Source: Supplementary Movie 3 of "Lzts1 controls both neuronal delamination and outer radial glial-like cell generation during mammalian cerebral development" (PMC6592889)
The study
The authors raise or remove Lzts1, a protein associated with microtubule components, in embryonic brain cells and test what it does to how cells behave at and near the apical (ventricular) surface. Apical radial glia are elongated progenitors with a process reaching that surface.

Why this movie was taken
It is one of three example movies of mouse cells forced to express Lzts1 (a fourth shows a control cell). Plasmids were electroporated at E12; 8–24 h later brain slices were cultured and imaged by confocal microscopy. The Lzts1 plasmid was 1.0 µg/µl for the matching figure panel. Labelling was sparse: Lyn-EGFP marks cell membranes; H2B-mRFP (nuclei) is also listed. The movie is one greyscale panel and which channel is shown is not stated. Arrows mark the endfoot of the apical process in the figure, so the apical side is probably down; the cyan dots are not explained. The clock runs 00:00 to 08:10, presumably h:min. Scale bar 50 µm.

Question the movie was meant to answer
How do the cell body and processes of an Lzts1-overexpressing radial glia-like cell behave over time, and does it divide, and where?

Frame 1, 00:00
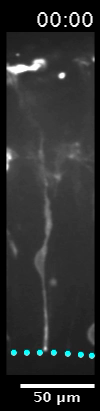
The cell here is a radial glia-like progenitor in the wall of the embryonic mouse cerebrum, still spanning the tissue and still attached at its apical end. Its thin apical process runs straight down to a bright endfoot on the dotted line, which probably traces the ventricular surface. A thicker, slightly varicose process continues basally and fades among other labelled processes, so its far end cannot be followed. The signal outlines processes and rims a rounded neighbour near the surface, which fits membrane Lyn-EGFP better than nuclear H2B-mRFP.

Normally, adherens junctions and their actomyosin belt hold such endfeet in the apical lattice, while microtubules and motors help carry the nucleus basally for S phase and back to the surface for mitosis. Forced Lzts1 could disturb either system: it might loosen or constrict the endfoot and let the cell detach, or alter nuclear movement and so where division occurs.

At the start, the soma is a slender spindle roughly 55–60 µm above the endfoot, with no mitotic rounding, so the cell is probably in interphase, although one frame cannot give its cycle phase or tell whether it is already becoming a neuron. The test is whether the endfoot holds, which way the soma travels, and where any division happens.

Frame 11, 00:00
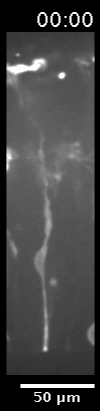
The cell has not changed: the clock still reads 00:00, and the soma, both processes and the endfoot are where they were. The overall brightening spans the whole field, background included, so it says nothing about Lyn-EGFP levels.

With the dotted guide gone, the apical process can be seen to end in a small, compact, bright swelling with no labelled membrane beyond it. A very faint neighbouring process seems to fade out at about the same depth, which modestly supports reading that line as the ventricular surface. The brightness of the endfoot probably reflects membrane packed into a small area where the process meets the surface. Membrane label alone cannot show whether its adherens junctions are intact or already weakened by Lzts1, so attachment here is inferred from position. This is the baseline for judging later withdrawal of the endfoot or movement of the soma.

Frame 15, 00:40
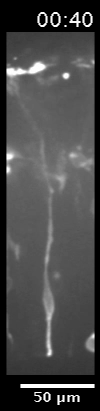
The progenitor is carrying its soma, and presumably the nucleus filling it, toward the ventricular surface. The distance from soma to endfoot shrinks from about 59 to 35 µm in 40 minutes, with every 10-minute step apical, averaging roughly 0.6 µm/min. The neighbouring landmarks shift far less, so this is not tissue drift. Such sustained apical travel resembles the G2 phase of interkinetic nuclear migration, in which dynein is known to pull the nucleus along microtubules toward the apical centrosome. Actomyosin squeezing from behind could also contribute.

The thick stretch of basal process behind the soma slims into a thin, even fibre, while the shortening apical process becomes thicker and brighter, probably as membrane and cytoplasm redistribute with the soma. The endfoot stays at the surface, so Lzts1 has neither detached this cell nor blocked apical transport yet. The soma remains a spindle, without mitotic rounding.

The basal process can now be traced faintly farther, slanting toward the bright basal structures, which extends my first description.

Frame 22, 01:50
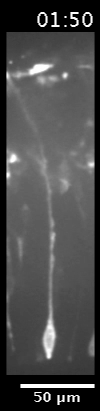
The progenitor completes its apical run and parks its soma just above the ventricular surface. The gap between soma centre and endfoot closes from about 34 to 17 µm by 01:00 and to roughly 12 µm by 01:20, then barely changes. A short side spike on the soma at 01:00 is soon withdrawn, probably a brief membrane protrusion.

The endfoot holds throughout, now on a short, stout, bright neck, and the basal process stays continuous as a thin fibre. Forced Lzts1 has therefore not prevented apical nuclear migration or detached this cell so far. This pause is where radial glia normally enter mitosis.

The soma has widened slightly but still tapers at both ends, so mitotic rounding is not evident. Its dark oval centre, probably the nucleus excluding Lyn-EGFP, becomes patchier at 01:40–01:50. That could be internal membranes crossing the focal plane or an early prophase change; without a nuclear signal, I cannot tell which.

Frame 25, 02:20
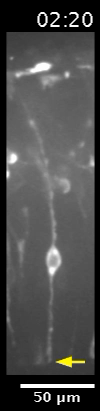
The progenitor leaves the ventricular surface without any visible division and throws its soma basally. It stays parked through 02:10, then moves about 54 µm in a single 10-minute step, at least 5 µm/min and roughly nine times its average apical speed up to 00:40. Neighbours barely move, so this is not drift.

The soma travels along its own fibre, arriving shorter and rounder with bright membrane at its apical pole. It trails a thin, beaded apical process to the arrowed level. The compact bright endfoot is now dim, probably because membrane moved off with the soma. The process reaches the surface, but its junctions cannot be judged.

So abrupt a jump resembles the mitotic somal translocation of outer radial glia, which depends on myosin II; Lzts1 may be promoting such contractility. Elastic recoil or neuronal-type translocation remain possible. The dark centre was a smooth oval again at 02:00, which weakens my prophase suggestion. Rounding followed by division here would favour mitotic translocation.

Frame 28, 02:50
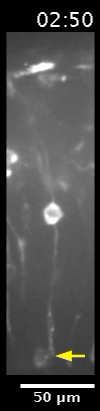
The progenitor brakes its basal run and begins to round up, as expected if the jump was mitotic somal translocation. The soma travels another 27 µm or so by 02:30, only about 5 µm more by 02:40, then stalls roughly 95 µm above its apical tip.

As it stops, the soma shortens and widens from a spindle to a blunt, nearly round body about 13 µm across, and its membrane brightens. The basal process, stout and bright at 02:30, dims into two faint strands. The cell is probably drawing process membrane into its soma as its cortex stiffens, although a focus shift could add to this. The second strand may be a branch or a neighbouring fibre.

The dark centre persists and no cleavage furrow is visible, so mitosis remains unproven. The apical process stays continuous, but its tip and arrow sit about 4–5 µm higher by 02:50. Lzts1 may be starting to free the endfoot, but this small shift needs confirmation.

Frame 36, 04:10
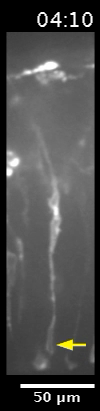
The progenitor divides far from the ventricle, which strengthens the mitotic somal translocation reading and shows that the earlier rounding was mitotic. At 03:00 it is oval along the radial axis; at 03:10 a narrow waist already separates two daughters roughly 95 µm above the apical tip, so cleavage falls within those 10 minutes. They lie one above the other, slightly oblique, so it ran closer to parallel than perpendicular to the ventricular surface. The study's control example rounds and divides at the surface, so Lzts1 may have displaced this division, although one cell of each cannot show cause.

The daughters stay compact at 03:30, then flatten together into spindles by 04:00, probably as cortical tension drops and microtubules rebuild. Membrane refills both processes: apically, the bright stretch stops short at 04:00 and joins the faint distal fibre by 04:10. The lower daughter probably inherits or regrows along that fibre, and the upper one the basal process, as in most basal radial glial divisions (PMC6710321).

The apical process persists through division, but its visible tip moves up and partly back, lying about 6–12 µm short of the neighbouring process's end. It may therefore already have lost contact, although a rounded labelled neighbour overlaps the last few micrometres. The tip broadens into two parallel edges, perhaps a swollen process or two fibres.

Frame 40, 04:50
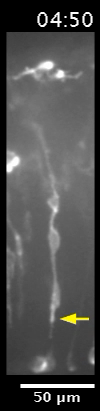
The division products now pull clearly away from the ventricle: the apical process, which probably belongs to the lower daughter, withdraws its bright tip basally by about 17 µm. Most of this happens by 04:30 (roughly 13 µm), followed by only about 2 µm per frame, while neighbouring endfeet stay at the surface. By 04:20 the two parallel edges have resolved into two strands, one ending at the arrow and a fainter one reaching farther apically. That faint strand persists below the bright tip but shortens, so it may be a thinning retraction fibre, though a separate fibre is possible.

A swelling builds just above the tip by 04:40, probably membrane and cytoplasm piling up as the process shortens. Lzts1 may favour this by weakening junctions or increasing contractility, but newborn neurons and intermediate progenitors also normally withdraw.

Meanwhile the lower daughter moves apically, widening the gap between sisters from about 17 to 25 µm along a thin link. The upper daughter stays put and keeps the basal process.

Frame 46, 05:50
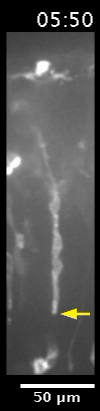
The lower daughter consolidates its withdrawal: it appears to have cut its last visible link to the ventricle, but its process then stops shortening. The faint strand beyond the bright tip is gone at 05:00 and returns only as a short stub at 05:10, which favours a retraction fibre, though a focus change could hide one. The tip ends bluntly and afterwards fluctuates by only a few micrometres, roughly 40 µm short of where the neighbouring process still ends near the surface. Retraction was therefore fast and then arrested, perhaps once tension was released.

A labelled neighbour that had rounded up at the surface shows two abutting bodies at 05:20, which separate by 05:40. It probably divides there, so the ventricle would still support mitosis in this slice, although two overlapping cells are possible and its Lzts1 level is unknown.

The club near the tip shrinks to a side spur by 05:20, and by 05:40 a bulge sits just below the lower soma. This may be membrane and cytoplasm travelling basally, or a new swelling.

The sisters' separation slows, the gap creeping only from about 24 to 28 µm, while the link between them thickens. Neither redivides; their shared column hides which process belongs to whom. Their fates remain open, as does Lzts1's role.

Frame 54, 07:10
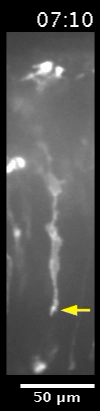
The sisters separate faster again. The upper daughter climbs basally by roughly 13 µm, mostly from 06:30 to 07:00, then pauses, while bright neighbours barely move. The lower daughter lags, and the gap widens from about 28 to 35 µm as their link thins into a beaded strand, probably stretched or drained of cytoplasm.

The upper daughter changes from a smooth spindle to an angular body with short spikes, where its basal process meets a side branch, and keeps that process. This hints at multipolar-like remodelling, as in newborn neurons or intermediate progenitors, but the basal process leaves a basal radial glia-like identity possible.

The bulge beneath the lower soma first spreads down the process at 06:00–06:10, then gathers into a second lobe by 06:20. The soma and this lobe stay distinguishable through 06:50, and by 07:00–07:10 their outlines run together into one elongated, irregular column. The process below slims, probably as membrane moves toward the soma. Its detached tip stays put but splits briefly at 06:20 and again at 07:00, then bends by 07:10, suggesting local exploration without regrowth to the ventricle. Neither sister redivides.

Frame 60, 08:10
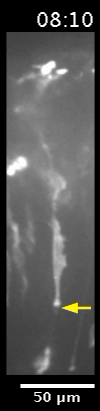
The lower daughter stays detached and gives up another 6 µm or so toward its soma, mostly by 07:40 and partly as an apical prong of its forked tip is lost, while the neighbouring process keeps its end near the surface. The fork collapses by 07:30, so the exploration I suggested was brief. By 08:10 it ends in a compact bright bulb, probably membrane gathered at a stalled or retracting tip.

The lower soma shows two distinct side lobes again at 07:30–07:50, which become less marked in a longer body by 08:10. The nucleus and membrane are probably shifting within it, though without a nuclear signal I cannot place the nucleus.

The upper daughter holds its position and basal process. Its spikes give way to a rounder outline, then a bent one, so it never settles into a stable multipolar form.

Neither sister redivides. The cell thus translocated, divided away from the ventricle, and left no visible apical attachment. That fits Lzts1 promoting delamination and outer radial glia-like behaviour, but fates need markers and causation needs more cells of both kinds.

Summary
An apical progenitor normally uses microtubule motors and actomyosin to shuttle its nucleus, divides at the ventricle, and is anchored there by endfoot junctions. This Lzts1-overexpressing cell began attached, moved its soma apically (00:00–01:20), and parked about 12 µm above its endfoot. It did not divide there. Between 02:10 and 02:20 the soma jumped about 54 µm basally along its own fibre, then slowed and rounded by 02:50, still trailing an apical process to within several micrometres of the surface. By 03:10 it had split into two stacked daughters about 95 µm above that tip. The sequence resembles mitotic somal translocation, which seems to depend on myosin II (PMC6710321).

After division, the apical process, probably the lower daughter's, withdrew most of its visible distance by 04:30, and its faint trailing strand was last seen at 05:10. The sisters separated in two bouts and changed shape without redividing. By 08:10 the tip ended in a bulb roughly 45 µm short of the neighbouring process's end, while the upper daughter kept a basal process.

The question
The movie answers this clearly for this one cell's behaviour and partly for Lzts1's role. The soma travels to the surface (00:00–01:50), translocates abruptly (02:20), rounds (02:50) and divides once, well away from the ventricle (03:10). The apical process outlasts division and then withdraws (04:20–05:10); it has not visibly regrown by 08:10. The basal process persists.

The study's control example also carries its soma to the surface, but rounds and divides there (about 02:00–02:30 on its clock), and labelled endfeet remain at the surface to the end. The contrast fits Lzts1 promoting delamination and outer radial glia-like division. However, Lyn-EGFP (the presumed label) cannot show junctions, chromosomes or fate, and thin strands can leave focus. One cell against one control cannot establish causation or frequency.

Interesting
1. The cell translocated and divided while it kept a long apical process, so translocation did not require full withdrawal. During division, though, the visible tip lay about 6–12 µm short of the neighbouring process's end, so contact may already have been lost. Another Lzts1 example from the study withdrew its apical process first and translocated later, so the order can vary. I am fairly sure of the order here, but not of attachment. Test: image ZO-1 or N-cadherin with a centrosome marker.

2. The soma paused about 50 minutes near the ventricle, then left undivided in one step. The control cell also waits there, for about 40 minutes, before rounding, so the pause is probably ordinary late G2. What differs is that this soma moves away around the time it would be expected to round. Lzts1 may thus change where mitosis happens more than when, or stored tension may have been released. The movement is clear; its cause is a guess. Test: image H2B-mRFP and a G2/M reporter at one-minute intervals, with and without blebbistatin.

3. Apical withdrawal was fast, then stalled, leaving a faint strand that disappeared. This could be abscission like that of newborn chick spinal cord neurons (PMC5653239), or a retraction fibre. Confidence is moderate because focus matters. Test: image F-actin and microtubules in thicker stacks, and look for a shed apical tip.

